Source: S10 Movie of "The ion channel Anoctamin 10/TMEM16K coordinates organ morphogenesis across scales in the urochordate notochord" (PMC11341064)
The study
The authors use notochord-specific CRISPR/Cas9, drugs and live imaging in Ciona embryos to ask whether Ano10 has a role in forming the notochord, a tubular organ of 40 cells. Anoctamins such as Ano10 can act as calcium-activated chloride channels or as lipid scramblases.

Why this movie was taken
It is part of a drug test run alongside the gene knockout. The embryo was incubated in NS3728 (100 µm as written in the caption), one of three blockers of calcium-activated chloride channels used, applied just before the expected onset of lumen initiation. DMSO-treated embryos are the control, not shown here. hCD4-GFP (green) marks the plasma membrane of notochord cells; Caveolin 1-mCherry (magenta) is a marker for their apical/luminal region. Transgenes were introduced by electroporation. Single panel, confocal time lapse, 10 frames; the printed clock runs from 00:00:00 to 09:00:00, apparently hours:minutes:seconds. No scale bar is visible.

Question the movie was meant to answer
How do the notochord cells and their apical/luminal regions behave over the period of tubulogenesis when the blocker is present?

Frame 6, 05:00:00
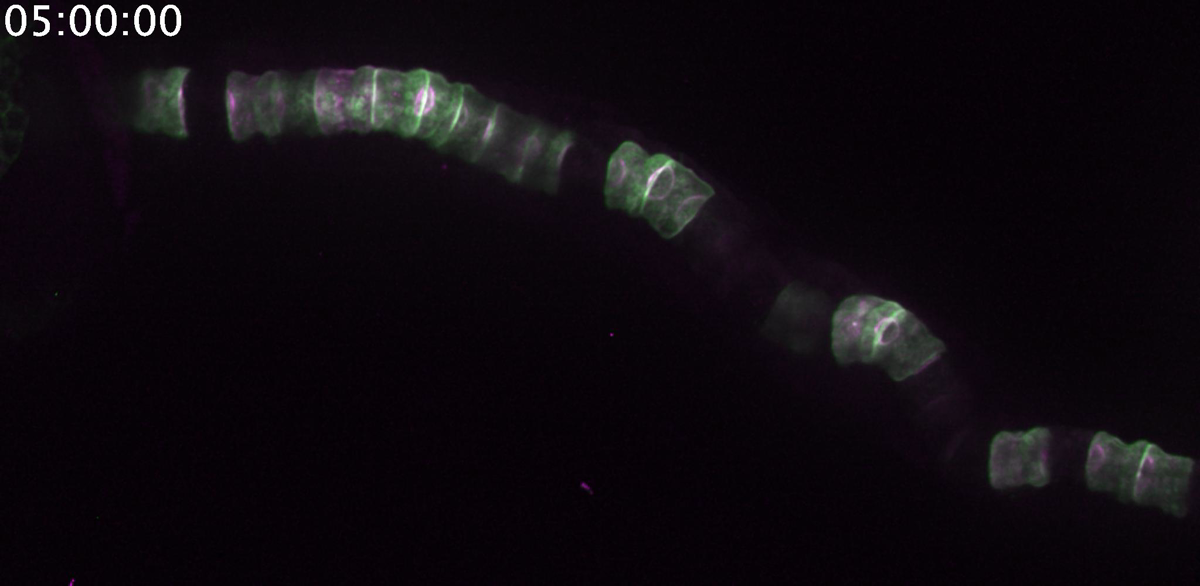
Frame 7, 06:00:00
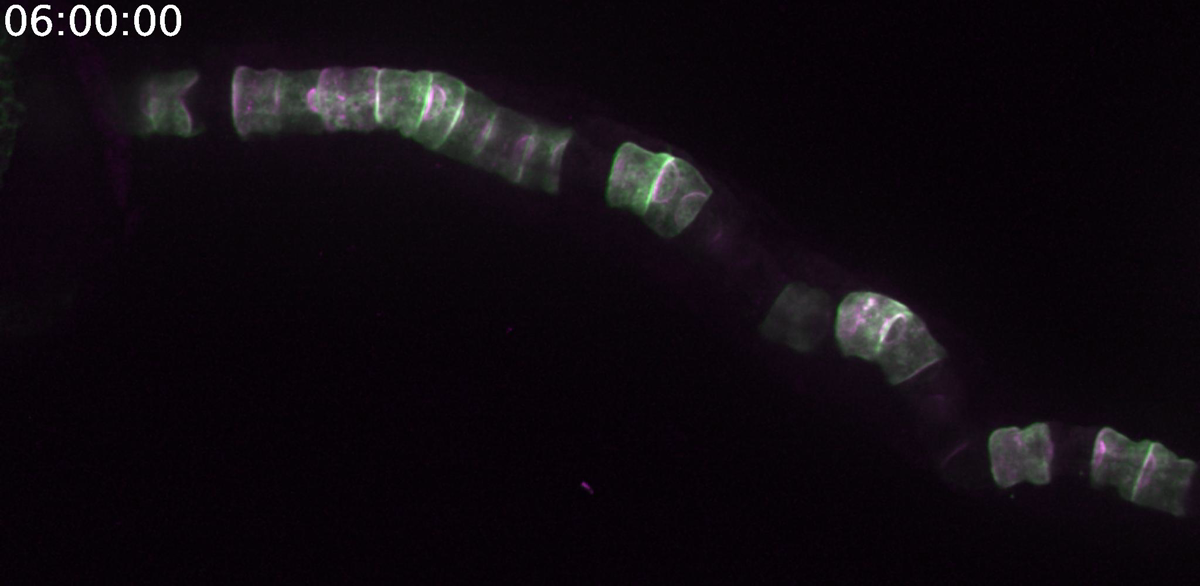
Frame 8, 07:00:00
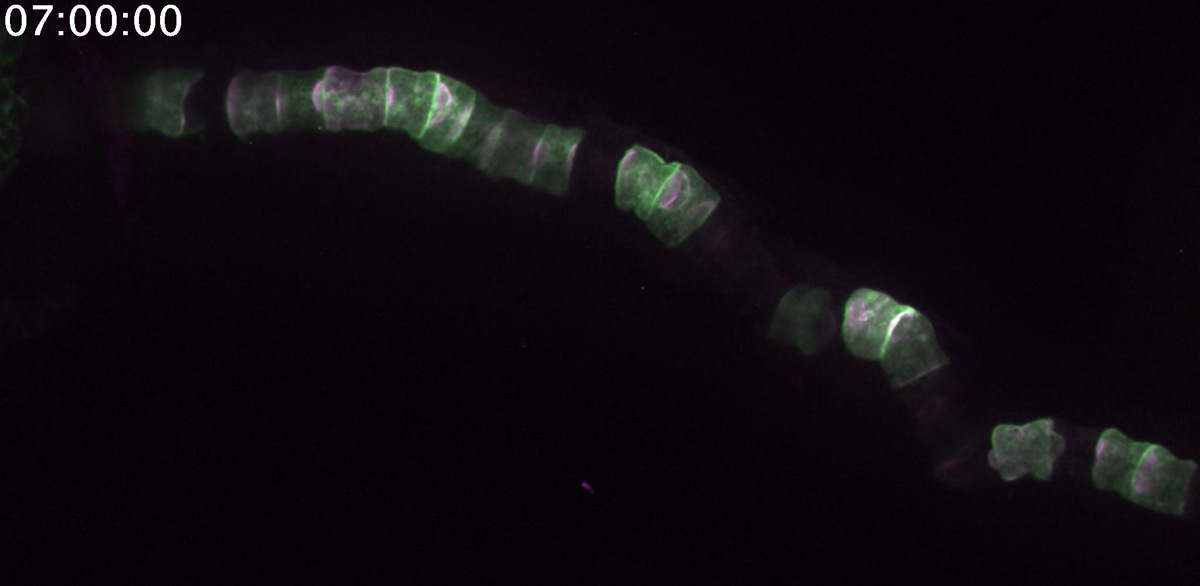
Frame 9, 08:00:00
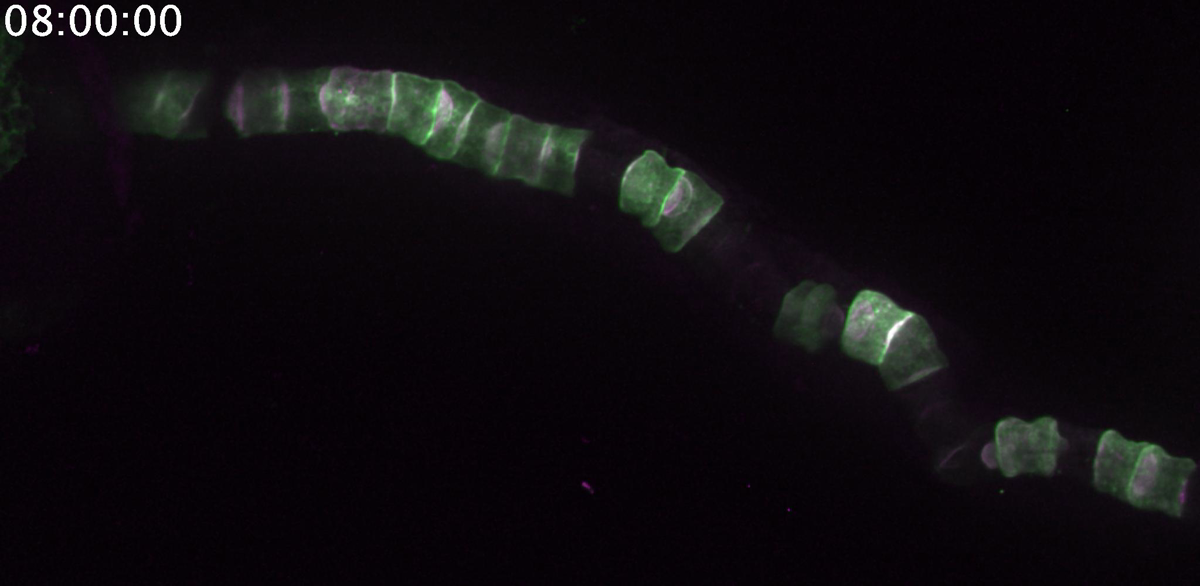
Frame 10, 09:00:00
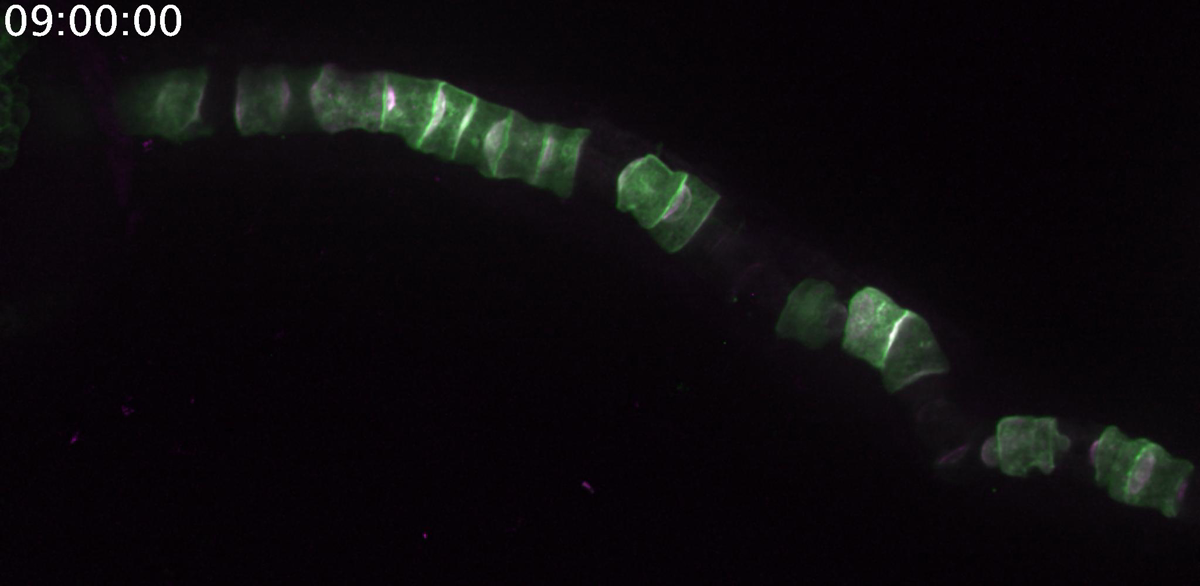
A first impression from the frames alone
Two-sided pocket becomes one-sided, then shows two nested domes. Seen: at 03:00-04:00 Caveolin 1 arcs bow to both sides of the contact; by 05:00-06:00 the pocket lies on the tailward side only; from 07:00 a bright, filled inner dome sits inside a fainter outer arc. Inference: the trunkward cell's apical membrane may have everted across the contact into its partner's hollow, leaving only a crescent of lumen. Pressure difference between partners, unequal apical stiffness, or rotation of the pair could cause it. If real, apical eversion is a route by which an opened lumen is lost without its domain disappearing.

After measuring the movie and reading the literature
Blocked lumens: one cell bulges into its partner
In one sea squirt embryo treated with a chloride-channel blocker, the hollow between two notochord cells opens normally, then one cell's hollow-facing surface appears to flatten and bulge the other way into its partner, leaving a thin crescent of the hollow.

The decisive tests, optical sections, a cytoplasmic marker and a second treated embryo, are not available, so what follows is a well-seen shape change with an inferred meaning.

Notochord cells of Ciona lie in a row like coins, and a lens of fluid opens at each contact. Each cell should be hollowed at both ends. In the two control movies end faces stay concave, and the pockets grow, tilt and join.

In this NS3728-treated embryo the middle labelled pair begins in the same way, with Caveolin arcs bowed to both sides of the contact. Across the contact, the trunkward arc then moves from 8 px on its own side (04:00) to 2 px (05:00), to 2 px on the far side (06:00), and to a dome reaching 14.5 px into the partner (07:00), inside an outer arc at 26.5 px. Two contours with a darker gap remain to 09:00, while both become shallower. The contact line stays thin, which argues against rotation. The observation holds, except that the pocket is not fully one-sided until 06:00. Such nested contours occur at 1 of about 8 labelled contacts.

Patchy labelling adds a partial check. Where a labelled cell meets a dark one, labelled material must come from the labelled cell. Outward Caveolin domes or caps appear late on 6 of 13 such faces, and 3 of these had an inward arc earlier. These are counts by eye. Seven faces lack a late dome: some stay concave, and the third pair's tailward face does the reverse, outward at 04:00 and concave at 09:00. So the behaviour is local, not the rule.

I favour a real reversal of the apical face at the middle contact (about 60%). The domes look filled, and released membrane packed into a one-sided lumen would also place label beyond the cell's edge (about 25%). Colour did not settle ownership. The cause is untested: low lumen pressure, unequal tension and toxicity all fit.

Repetition is weak: no nested domes in five other movies. The knockout embryo shows pockets becoming filled one-sided caps, the T16A movie shows rings only, and the NPPB movie is not legible. An automated curvature count failed its own check and was dropped.

The paper shows this embryo in S6D Fig and measures smaller lumens, but neither the text read nor its marks mention reversal. The nearest paper opened reports basal blebs in this tissue. What is left as new is an apical face doming outward after the lumen has opened, in one embryo.

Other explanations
1. Labelled material released into a one-sided lumen (vesicles, shed apical membrane): about 25%. For: filled look, Caveolin enrichment, and it too puts label beyond the labelled cell's edge. So the mosaic faces show which cell the label came from, not that the dome is still part of that cell. Against: stepwise shift of a single arc (-8, -2, +2, +14.5 px) and the sharp gap to the outer arc. Not excluded.
2. Oblique view or rotation of a symmetric or plano-convex lumen: about 12%. For: the pair shears and the embryo bends. Against: contact line thin at f7-10; outward domes seen in profile at free faces.
3. Apical bleb (local herniation) rather than whole-domain eversion: a sub-form of the favoured reading; the round domes on the tail-end cell look bleb-like. Not separable at 1 h intervals.
4. Normal tilting or crawling: about 3%. Not seen in the two controls.
5. Toxic or light damage as the cause: not excluded; would not alter the geometry.

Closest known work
Nearest opened: PMC13042197 (keyword passages), Ciona notochord: actomyosin drives lumen growth; membrane blebs outward after ERM loss or ECM digestion, but on the basal side. Left as new: outward doming of the apical, Caveolin-rich face into the partner after a lumen has opened.
PMC11341064 (opened, source): same embryo; limited lumen expansion, no reversal described.
PMC10007804 (keyword passages): DYRK1 and endocytosis needed for notochord lumen expansion; no inverted face in those passages. Cites Deng 2013 (Slc26 anion transport and lumen expansion), not opened.
PMC3254656 (abstract only): cortical tension difference makes a two-cell C. elegans contact bulge to one side; same principle, no lumen.
PMC7603353 (abstract only): Marcksl1 overexpression gives endothelial blebs on apical and basal membranes during lumen formation, fewer with less blood flow; nearest for apical blebbing, different tissue.
PMC9930133 (abstract only): hepatocyte apical bulkheads cross the lumen; structured links that oppose pressure.

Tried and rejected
Automated bow of labelled faces: main movie median +0.08 of cell width (n = 92), DMSO -0.01 (n = 75). Apparently supportive, but dropped: the main movie already reads convex at early frames, faint neighbours and tilt corrupt the masks, and visible domes were missed, so it failed its positive control. Colour ratio for ownership: dome mCh/GFP 0.91 (f8), 0.76 (f9); trunkward cell 0.73, 0.70; tailward cell 0.87, 0.78: not discriminating, at f8 nearer the tailward cell. Rim-line bulge of the tail-end cell: noisy at f4-5, used only alongside images.

